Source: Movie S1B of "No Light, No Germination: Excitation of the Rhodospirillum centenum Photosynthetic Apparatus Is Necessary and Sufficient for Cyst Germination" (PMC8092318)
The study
R. centenum is a photosynthetic bacterium that can form dormant, thick-walled cysts. The authors ask which environmental cues affect the return of cysts to the vegetative state, testing light, nutrients and mutant strains.

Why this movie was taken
It follows cysts of the Δrxn mutant, which makes photopigments but lacks a functional photosynthetic reaction center; a companion movie shows wild type under similar conditions. Rugose colonies grown on cyst-inducing plates were briefly sonicated and placed on a nutrient (CENS) 1% agarose pad at 37°C, under a 60× oil objective on an inverted microscope. The microscope light stayed on throughout. No fluorescent marker is described; the image is greyscale. The colonies were not purified, so vegetative cells may also be present; nothing in the frame is labelled except the clock. There is one small image panel at the upper right of an otherwise black frame. Frames are about 10 min apart; the printed clock runs from 0 to 690 min. No scale bar.

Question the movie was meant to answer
What, if anything, happens to cysts of this mutant over time on nutrient medium in continuous light?

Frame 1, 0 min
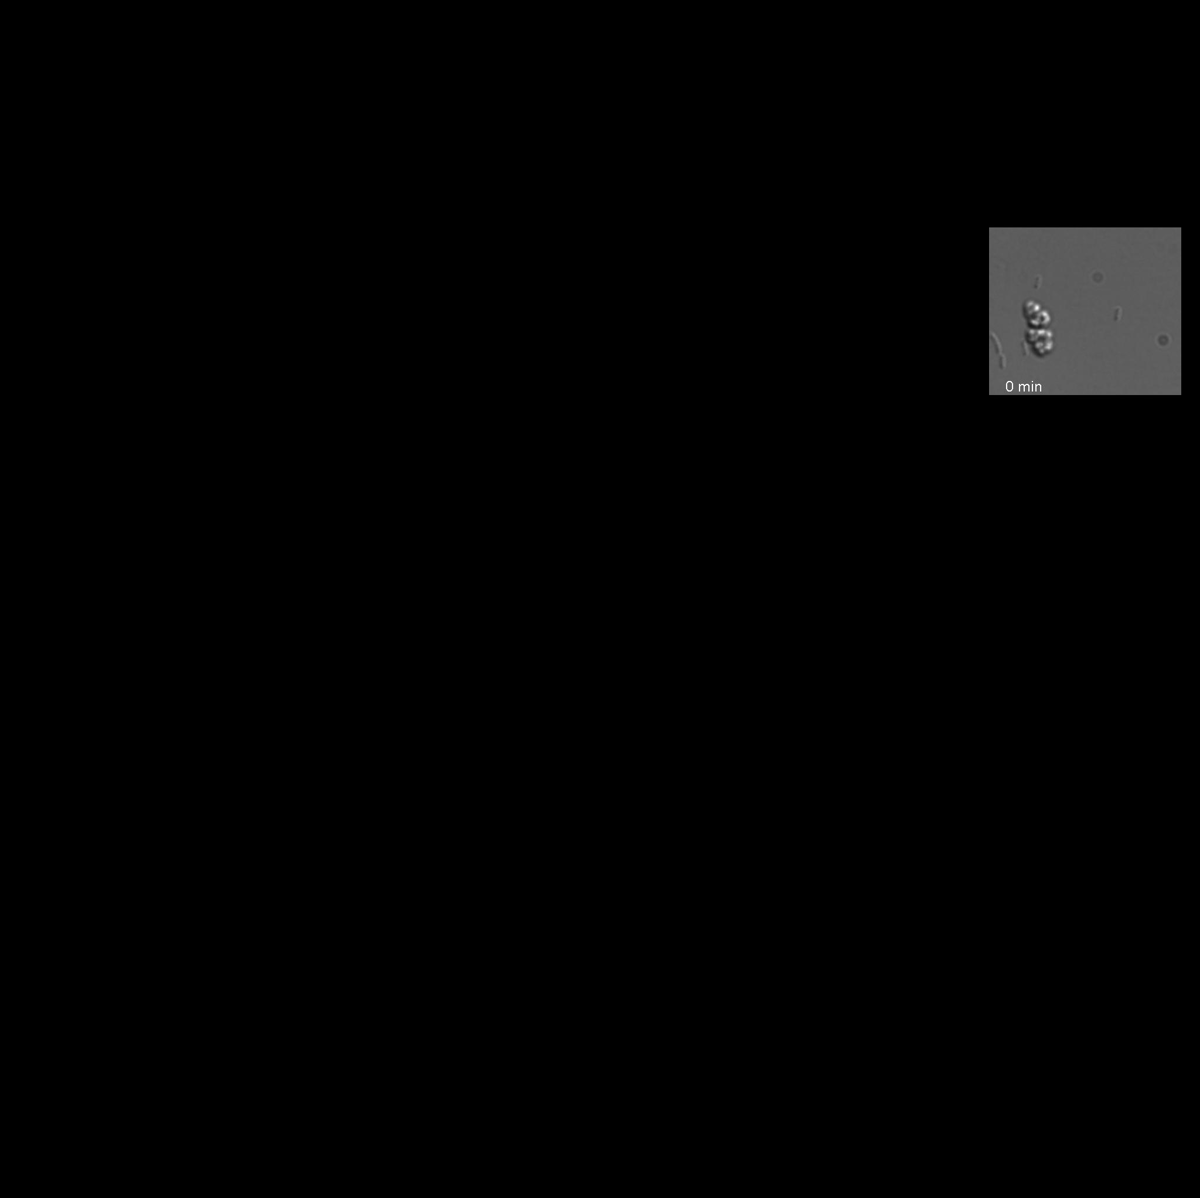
Two clusters of dormant *R. centenum* cells lie almost touching, each apparently several rounded cells packed together. In this species, cyst cells are known to share a thick polysaccharide coat, lack flagella and store highly refractive polyhydroxybutyrate granules (PMC7117780). The strongly refractile lobes and bright spots fit dense, granule-filled cysts, although unlabelled optics cannot separate granule from coat. The much thinner, low-contrast rods nearby are probably vegetative cells carried over from the unpurified colony. They include a long, curved one that may be two cells end to end, and one lying along the flank of the lower cluster; whether they are alive is not yet clear.

In other work, wild-type cysts on nutrient agar first swell slightly, shift within the coat, and then emerge in pairs about 5.5 h after induction, leaving an empty husk (PMC7117780). Wild-type cells in light can power growth through the reaction center, which turns absorbed light into electron flow and a proton gradient. Δrxn cells still make pigment but cannot do this, so they would have to rely on respiration, if the pad supplies enough oxygen. The experiment therefore asks whether nutrients and continuous light can revive cysts without photosynthetic electron transfer.

At 0 min the clusters are compact, with no cell breaking out, so they appear dormant. One frame cannot show whether they are viable. Growth of the neighbouring rods would show that the pad supports this strain.

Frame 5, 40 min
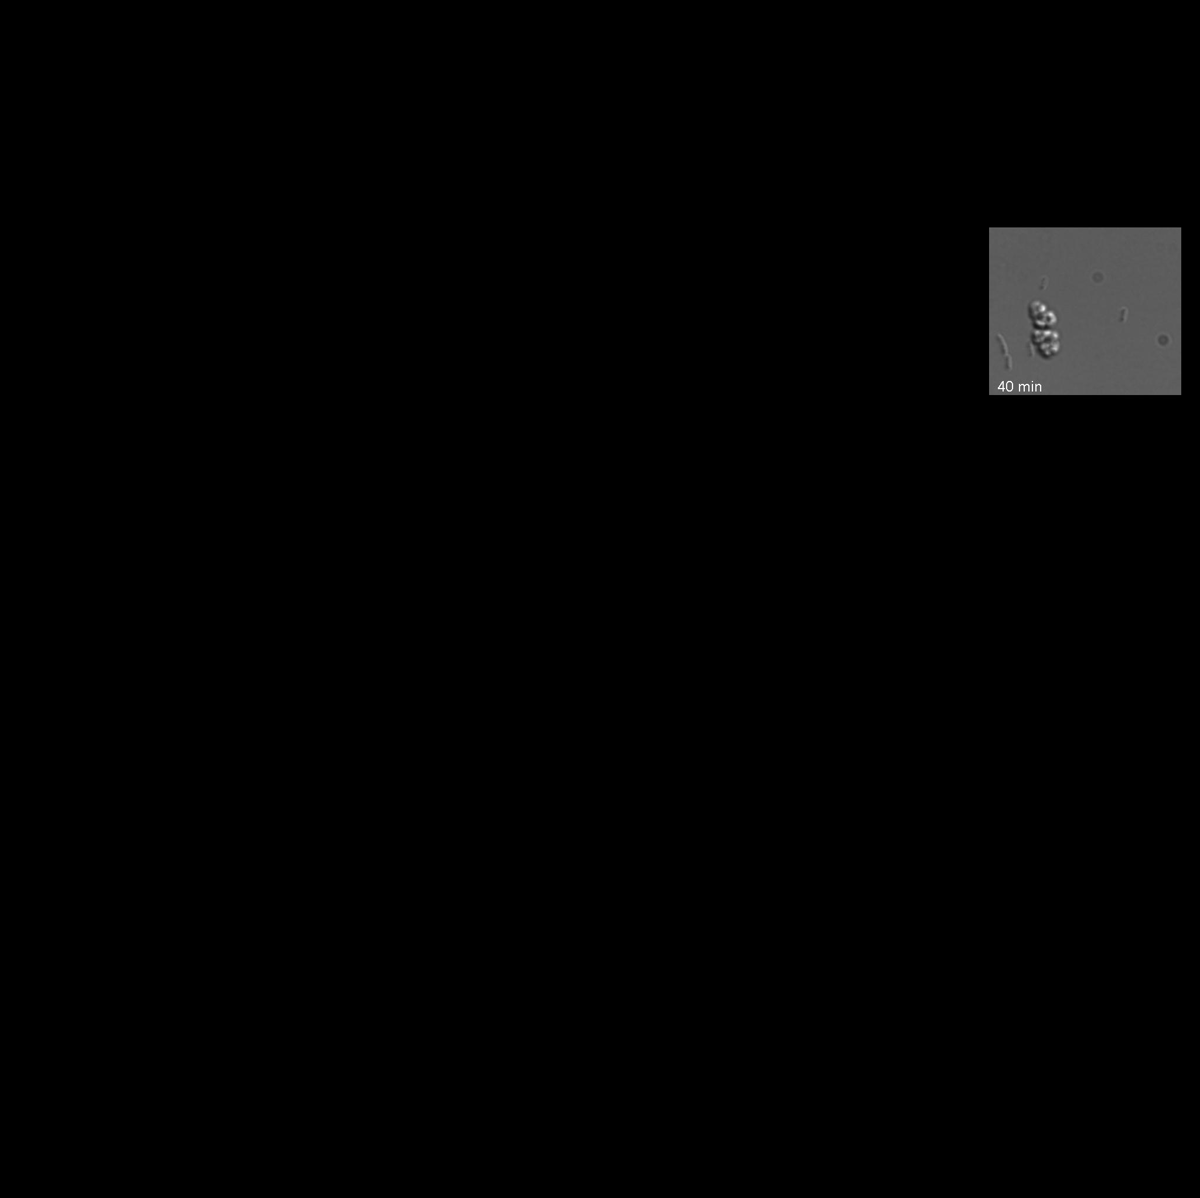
The cysts remain dormant by every sign visible here. Through 40 min both clusters keep their lobed outline, tight packing and strong refractility, and no cell swells, elongates or leaves the coat. The cyst cells have therefore not visibly taken up water, thinned their dense contents or begun outgrowth. Early steps such as nutrient uptake or restarting respiration could still be under way, since they need not alter shape at first.

The thin rods also show no clear elongation, division or swimming. They and the cysts shift together, which is stage or pad drift rather than motility. The rods may be in lag after transfer from the cyst-inducing plate, short of energy, pressed against the agarose, or dead. So the pad has not yet been shown to support growth of this strain, and 40 min is too early to blame the cysts' inactivity on the missing reaction center.

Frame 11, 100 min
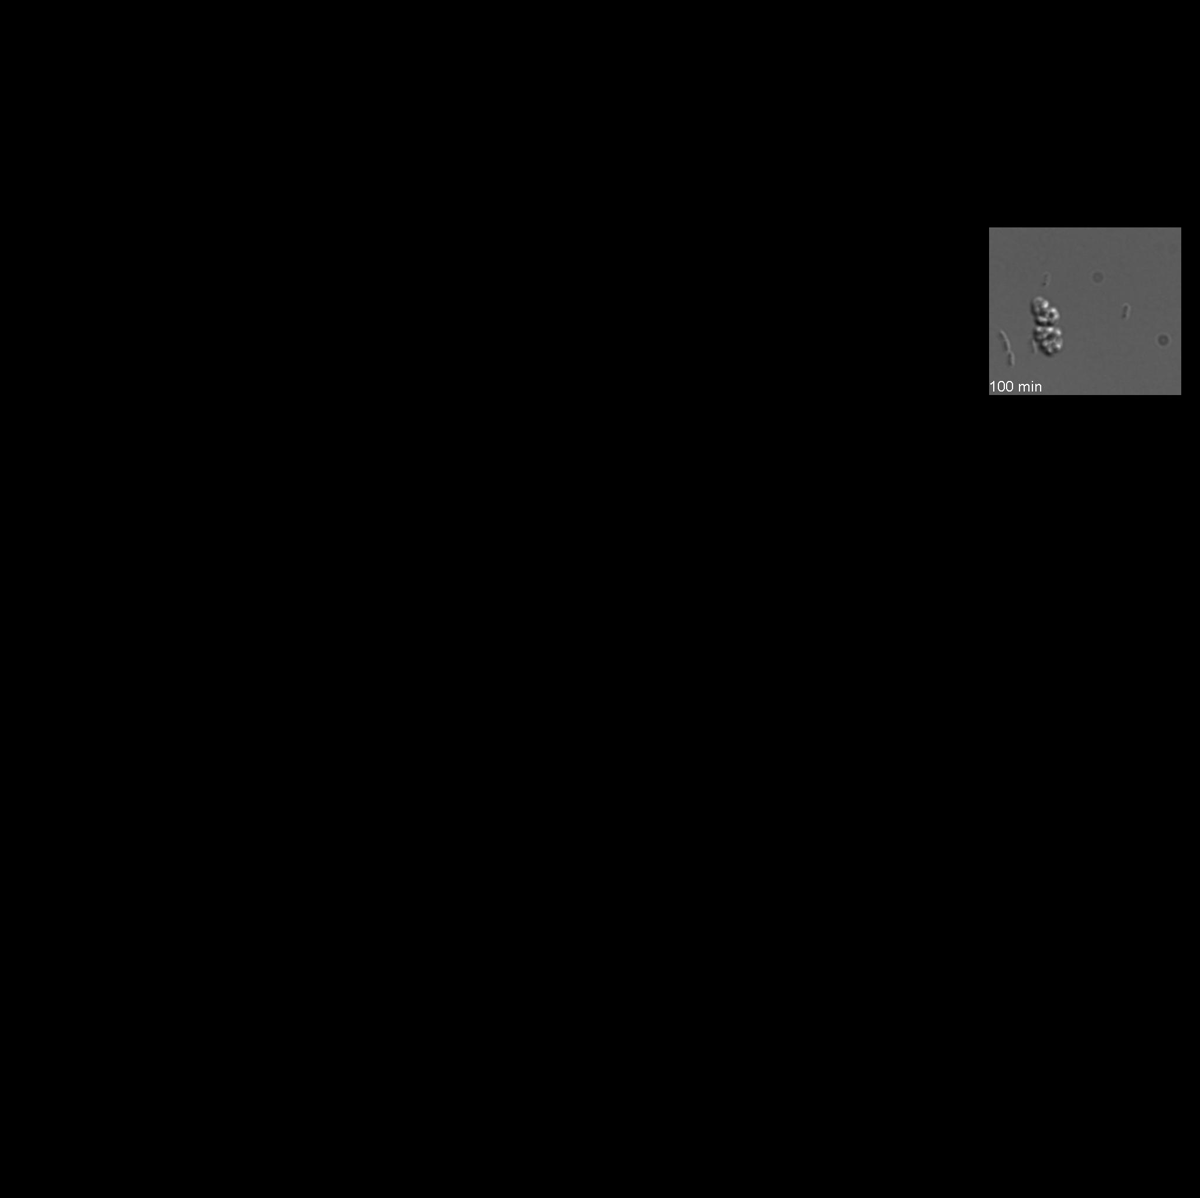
The cysts remain closed at 100 min, but they are no longer exactly the size they were. The two clusters together cover about 7% more area than at the start, and their outer ends move slightly apart measured against the free rods, which keep their spacing. This fits the first slow uptake of water by the cyst cells or a slight loosening of the shared coat. In wild-type cysts a slight swelling is the earliest visible step of germination (PMC7117780). The change is still small, and the focus settled a little over the same time, so it needs to continue before it counts. The cells stay strongly refractile and none leaves the coat, so any use of reserves is too small to see.

The vegetative-looking rods do not join in. The long, curved pair and the shorter rods keep their lengths and show no new constriction, and all of them drift together. Growing rods with a doubling time of a few hours should have lengthened noticeably by now, so these are probably in prolonged lag, short of energy or dead. Limited oxygen under the pad could hold back cells of a strain that cannot use light to drive electron transfer.

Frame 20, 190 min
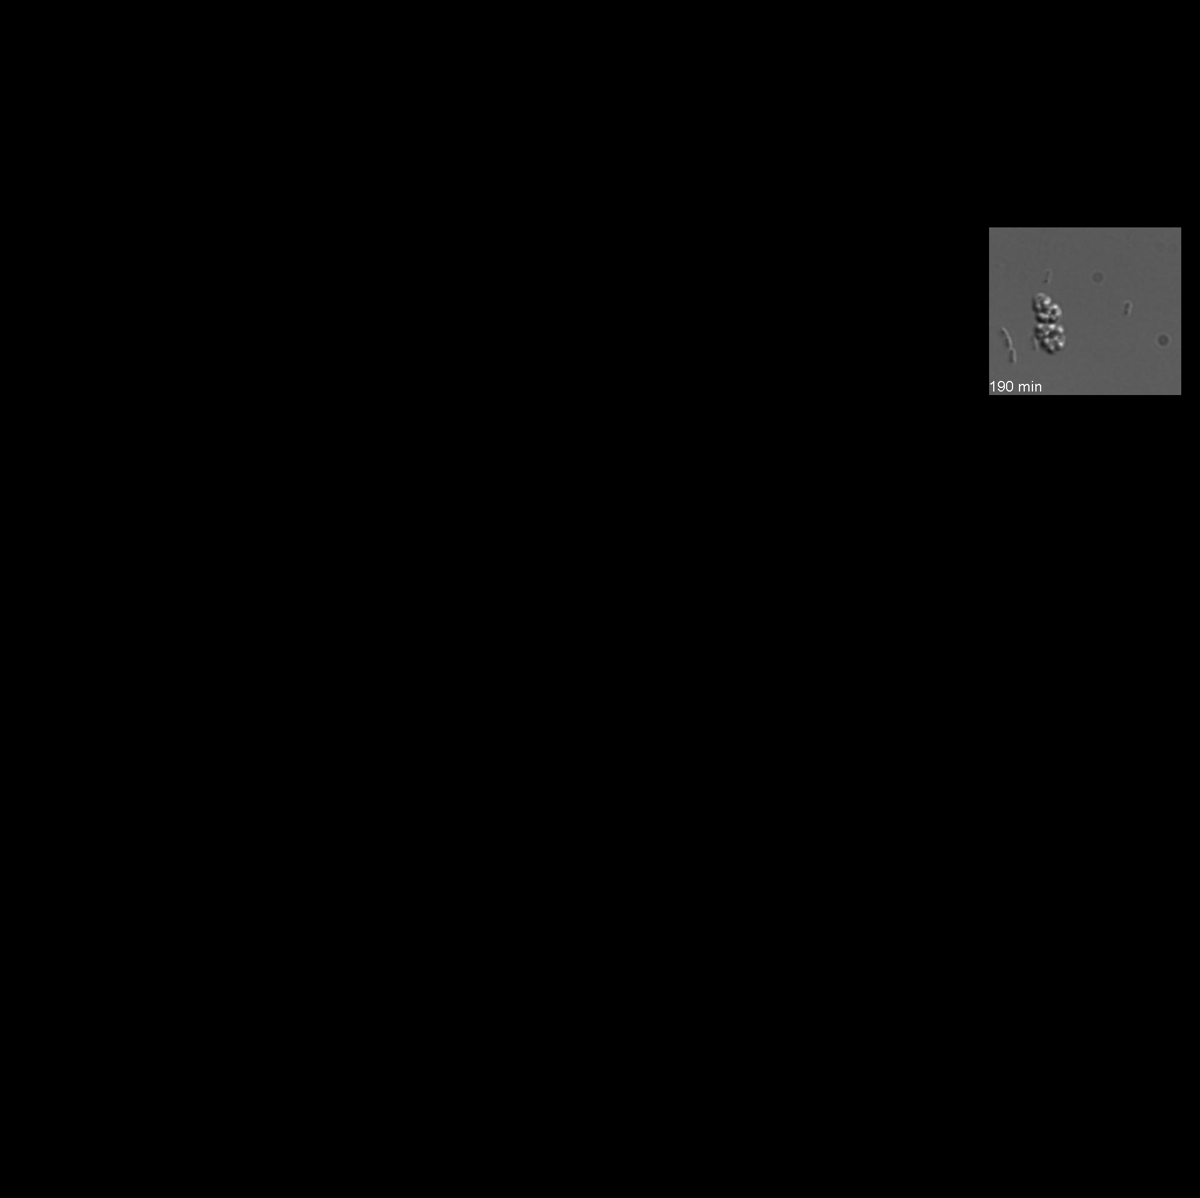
The cysts are swelling slowly inside an intact coat. By 190 min the two clusters cover about 15% more area than at the start, roughly half of it gained since 100 min, while the neighbouring rods keep their lengths and distances. Growth of the footprint on both sides of fixed neighbours is neither drift nor magnification. It fits water uptake by the cyst cells or loosening of the coat. In the lower cluster the crowded cells on the side away from the flanking rod become separate rounded bodies, which may be the cells shifting within the coat, as wild-type cells are known to do early in germination (PMC7117780). The clusters stay bright and refractile, and no cell pushes out.

The rods still show no clear elongation or division, and the long pair has the same junction between its two parts. After three hours on nutrient medium at 37°C, a short lag after transfer becomes a weaker explanation. Dead or energy-starved cells are now more likely, though the movie cannot tell which. The swelling of the cysts beside them shows that the rods' inactivity does not predict what the better-provisioned cysts will do.

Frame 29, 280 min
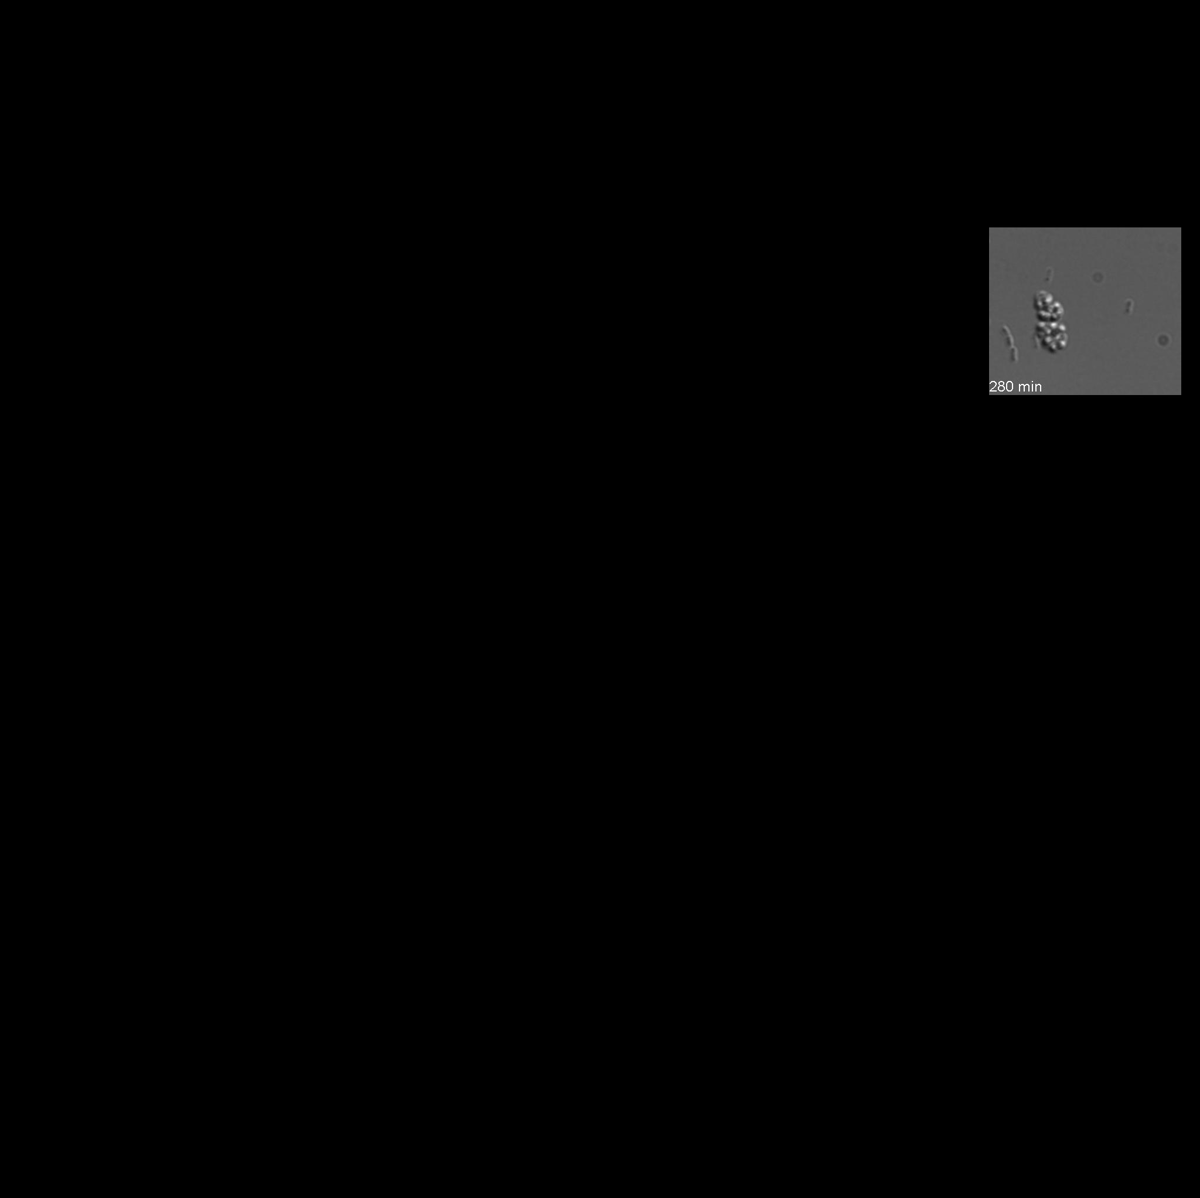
The cysts remain unopened at 280 min and are still swelling, though this interval adds only a few percent. Their combined area is now nearly 20% above the start. In the lower cluster the outer cells look rounder and more distinct from one another, and the far end of the upper cluster also moves slightly outward, so both clusters take part. The free rods keep the same size and much the same contrast, so a focus change is now a weaker explanation than water uptake or loosening of the coat.

Both clusters stay strongly refractile, so any use of stored carbon is too small to see, and no cell elongates or escapes. Swelling of this kind need not depend on light-driven electron transfer; respiration or passive hydration could account for it. In wild-type germination, genes for ATP synthase and NADH dehydrogenase rise within the first 0.5 to 1.5 h, whereas the reaction-center genes rise only near 6 h (PMC7117780).

The rods still neither lengthen nor divide after more than four and a half hours, which makes a simple lag less likely still.

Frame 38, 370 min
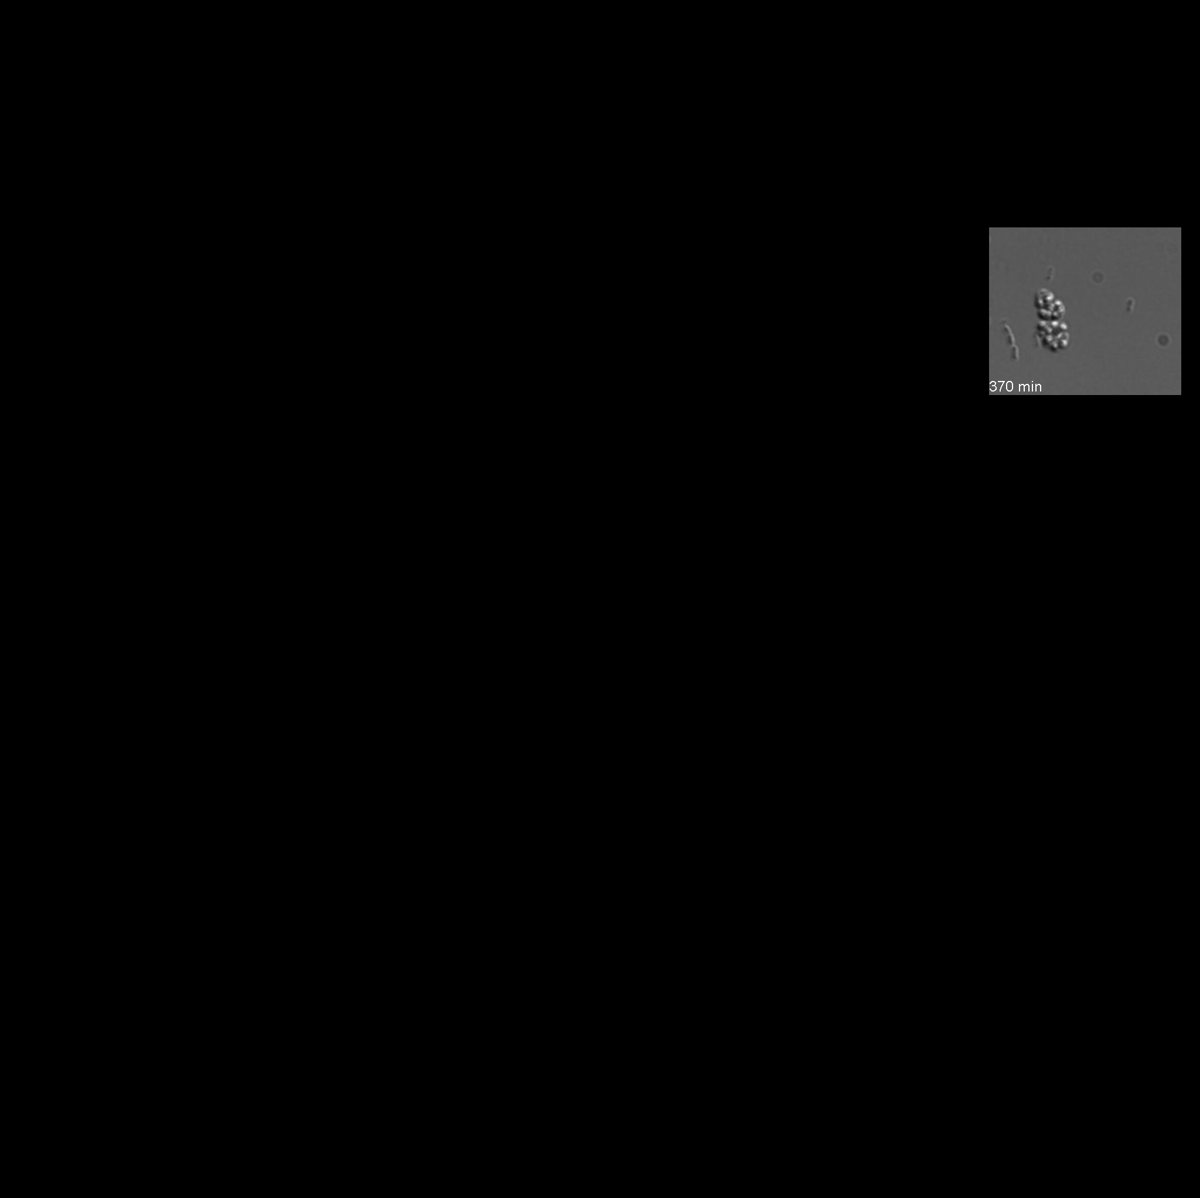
The cysts stay closed through 370 min but continue to swell. Their combined area gains about another 5% and stands roughly a quarter above the start, with both clusters extending outward against free rods that do not move apart. The cells inside are also easier to tell apart: the end cell of the upper cluster starts to look like a ring, and the lower cluster's outer cells are rounder. Water uptake with loosening of the coat explains this better than focus, since the isolated rod stays equally sharp. The clusters remain refractile and no cell elongates or leaves.

This is the time to expect escape. In the wild-type companion movie the cyst cluster also swells first, and its first cells come out at about 375-385 min; published wild-type cysts emerge at 5.5-6 h (PMC7117780). The mutant has therefore reached the swollen stage without yet opening.

The rods keep their lengths, and the long pair neither separates nor divides. A faint feature just beyond its far pole becomes distinct between 340 and 350 min and remains. It appears in one step rather than growing out, so it is probably material settling at the tip or coming into focus. Lack of usable energy in Δrxn is a plausible cause of the delay, but low oxygen or lost viability would look the same.

